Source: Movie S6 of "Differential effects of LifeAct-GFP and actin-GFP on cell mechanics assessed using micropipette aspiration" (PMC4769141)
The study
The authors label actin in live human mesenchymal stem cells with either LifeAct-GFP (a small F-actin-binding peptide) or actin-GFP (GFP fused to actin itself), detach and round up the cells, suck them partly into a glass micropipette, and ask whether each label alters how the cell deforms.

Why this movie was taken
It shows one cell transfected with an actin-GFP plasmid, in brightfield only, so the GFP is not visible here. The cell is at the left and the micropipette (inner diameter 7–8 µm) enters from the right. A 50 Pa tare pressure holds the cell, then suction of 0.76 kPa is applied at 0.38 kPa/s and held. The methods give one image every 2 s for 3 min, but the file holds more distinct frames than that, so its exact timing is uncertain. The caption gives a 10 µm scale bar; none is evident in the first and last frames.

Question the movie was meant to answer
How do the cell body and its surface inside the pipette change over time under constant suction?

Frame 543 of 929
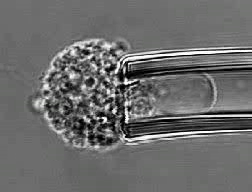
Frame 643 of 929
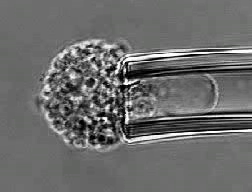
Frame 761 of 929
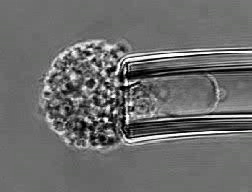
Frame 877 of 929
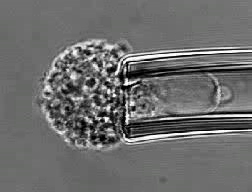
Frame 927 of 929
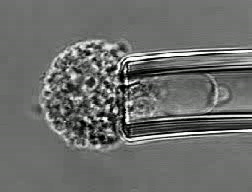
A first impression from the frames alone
A second, small bleb leaves a nearly stalled tongue while the old dome edge holds. Seen: after a long near-plateau at about 18 µm the middle of the dome gives way. A small bleb appears between frames 715 and 741, inflates within seconds and then almost stops. The earlier edge still crosses its base. Known: membrane can leave the cortex when linkers fail, and a cortex can reform beneath a bleb membrane. Inference: the first bleb had rebuilt a load-bearing layer, and failure was delayed at unchanged nominal suction, as in linker fatigue or slow myosin-driven pressure build-up. The dome centre failed, not the wall corners. A creep law with one relaxation time does not predict such an event.

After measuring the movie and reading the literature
A late second bleb in a "single-bleb" cell
About 140 seconds into steady suction, a 3-micrometre bubble of membrane pops out of the nearly stalled tip of the sucked-in cell; it looks like the repeat blebbing the authors already describe for most of these cells, although their caption gives this cell a single bleb.

In this one cell the observation is right; the proposed cause is not shown. No membrane, ezrin or myosin label, pressure log or z-stack exists, so linker fatigue, slow pressure build-up and cortex rupture cannot be separated.

The file holds 93 distinct images, about three minutes at the Methods' 2 s interval. The organelle-free tongue advances fast, then creeps at about 0.014 µm/s near 17 µm (scale). By 142-144 s a nub stands on the middle of the projected dome. It reaches about 2.2 µm some ten seconds later and 2.9 µm by the end, while the old edge keeps its contrast across the base. The actin-GFP movie of the same cell shows it too: signal rises fourfold and neighbouring areas stay at background. Noise, compression and passing debris do not explain that. A pressure step is unlikely, because the dome's mid-height slows and body and neck do not jump. One flank later recovers its earlier speed, and pressure was not recorded.

The likeliest explanation is ordinary repeat blebbing. Late secondary blebs after a wait occur in 2 of 2 LifeAct cells opened, both selected by the authors as multi-blebbing, and in 0 of 1 control captioned single bleb. In S4 an actin rim builds for about 30 s before a smaller bleb pops out, leaving the old rim across its base. In S3 the front waits about a minute before the last advance. But S4's second plateau lasts about 115 s with no third bleb, so stalling does not predict blebbing.

Evidence against the rebuilt-layer reading in this cell: no actin-GFP rim appears at the dome, although the body rim is visible. This is weak evidence, since actin-GFP labels the cytoplasm strongly (Fig. 1H). An actin band left at the granule front does support the tongue being a first bleb. The continuous edge at the base would also fit a separate vesicle; only a membrane dye would decide.

The source paper reports the process: most blebbing cells bleb repeatedly, with a new cortex between blebs (Fig. 2). Earlier work from the group classifies the same behaviour, as does a chondrocyte study. What is left is a caption mismatch: 'single bleb' beside a poster showing a small bleb on a bleb-like tongue. Whether this affects their counts is untested.

One detail stays open. The late bleb carries about a tenth of the tongue's actin-GFP signal for some 30 s, while S4's second bleb matched its neighbour within about 6 s (different label). A bleb partly off the confocal plane is the simplest cause.

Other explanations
Pressure step, 0.05: mid-height dome speed falls (0.076, 0.042, 0.015 px/s) and body and neck show no jump at onset. Against this exclusion: the upper flank recovers to 0.063 px/s after first falling from 0.059 to 0.037, and pressure was not recorded in the file.
Separate vesicle or debris, 0.07: against, it grows from nothing in place, stays attached ~40 s and carries some actin-GFP. For, it is dim and the old edge is continuous at its base, which is the reader's own refuting condition; without a membrane dye this edge could be cortex or membrane. S4 and S2 show leftover edges at the base of genuine secondary blebs, so the edge alone does not decide.
Existing bleb coming into focus, 0.04: progressive growth without change in the dome edge argues against.
Compression or line artefact, <0.01: persists for 20 images and in two channels.
Tongue not a bleb, so this is the cell's only bleb (possibly the caption's meaning), 0.2; this concerns naming and overlaps the best explanation. For: the tongue was already near 50 units of actin-GFP in its first images. Against: it is organelle-free, like S1's captioned bleb, with an actin band behind it.

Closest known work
Nearest: PMC4769141 (source, opened). Same: repeated blebbing with a new cortex between blebs, at the same suction. Different: this cell is captioned single-bleb and no waiting times are given.
PMC4255193 (opened, passages): hMSCs at 0.755 kPa sorted into none, one or multi-bleb with movies; new cortex reforms in the bleb; cortex remodelling in multi-blebbing cells called hard to see.
PMC4769095 (opened, passages): chondrocytes with one or multiple blebs; cortical actin drops at bleb initiation, remodelling measured over 20-120 s.
PMC5709380, PMC12699424, PMC4632591: search openings only, not read; models and experiments on detachment, expansion and cortex regrowth.
Left as new: only the description of this one late event (onset, growth, dim actin-GFP), and its conflict with the caption.

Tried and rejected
Lower-flank edge tracking locked onto another edge. The first S1 tracker failed; a second one worked apart from a few jumps and shows S1's edge reaching ~308 px then drifting back to ~302 with no new advance. The patch statistic used for S6 is not discriminating in S1 (noise 9-27), so S1's absence rests on frames, kymograph and edge track. The S2 kymograph saturated; S2 was judged from frames and S3. Pipette-wall registration was ambiguous along the axis; the tip corner drifts smoothly by ~1.8 px in total. S6/S7 alignment is uncertain by about one image (lowest scatter at lags -1 and 0), so the two onsets agree only to ~2-4 s. A dome actin rim in S7 was searched for and not found. S7 bleb-area signal crept from 0.18 to 0.91 before the event, probably dome creep.

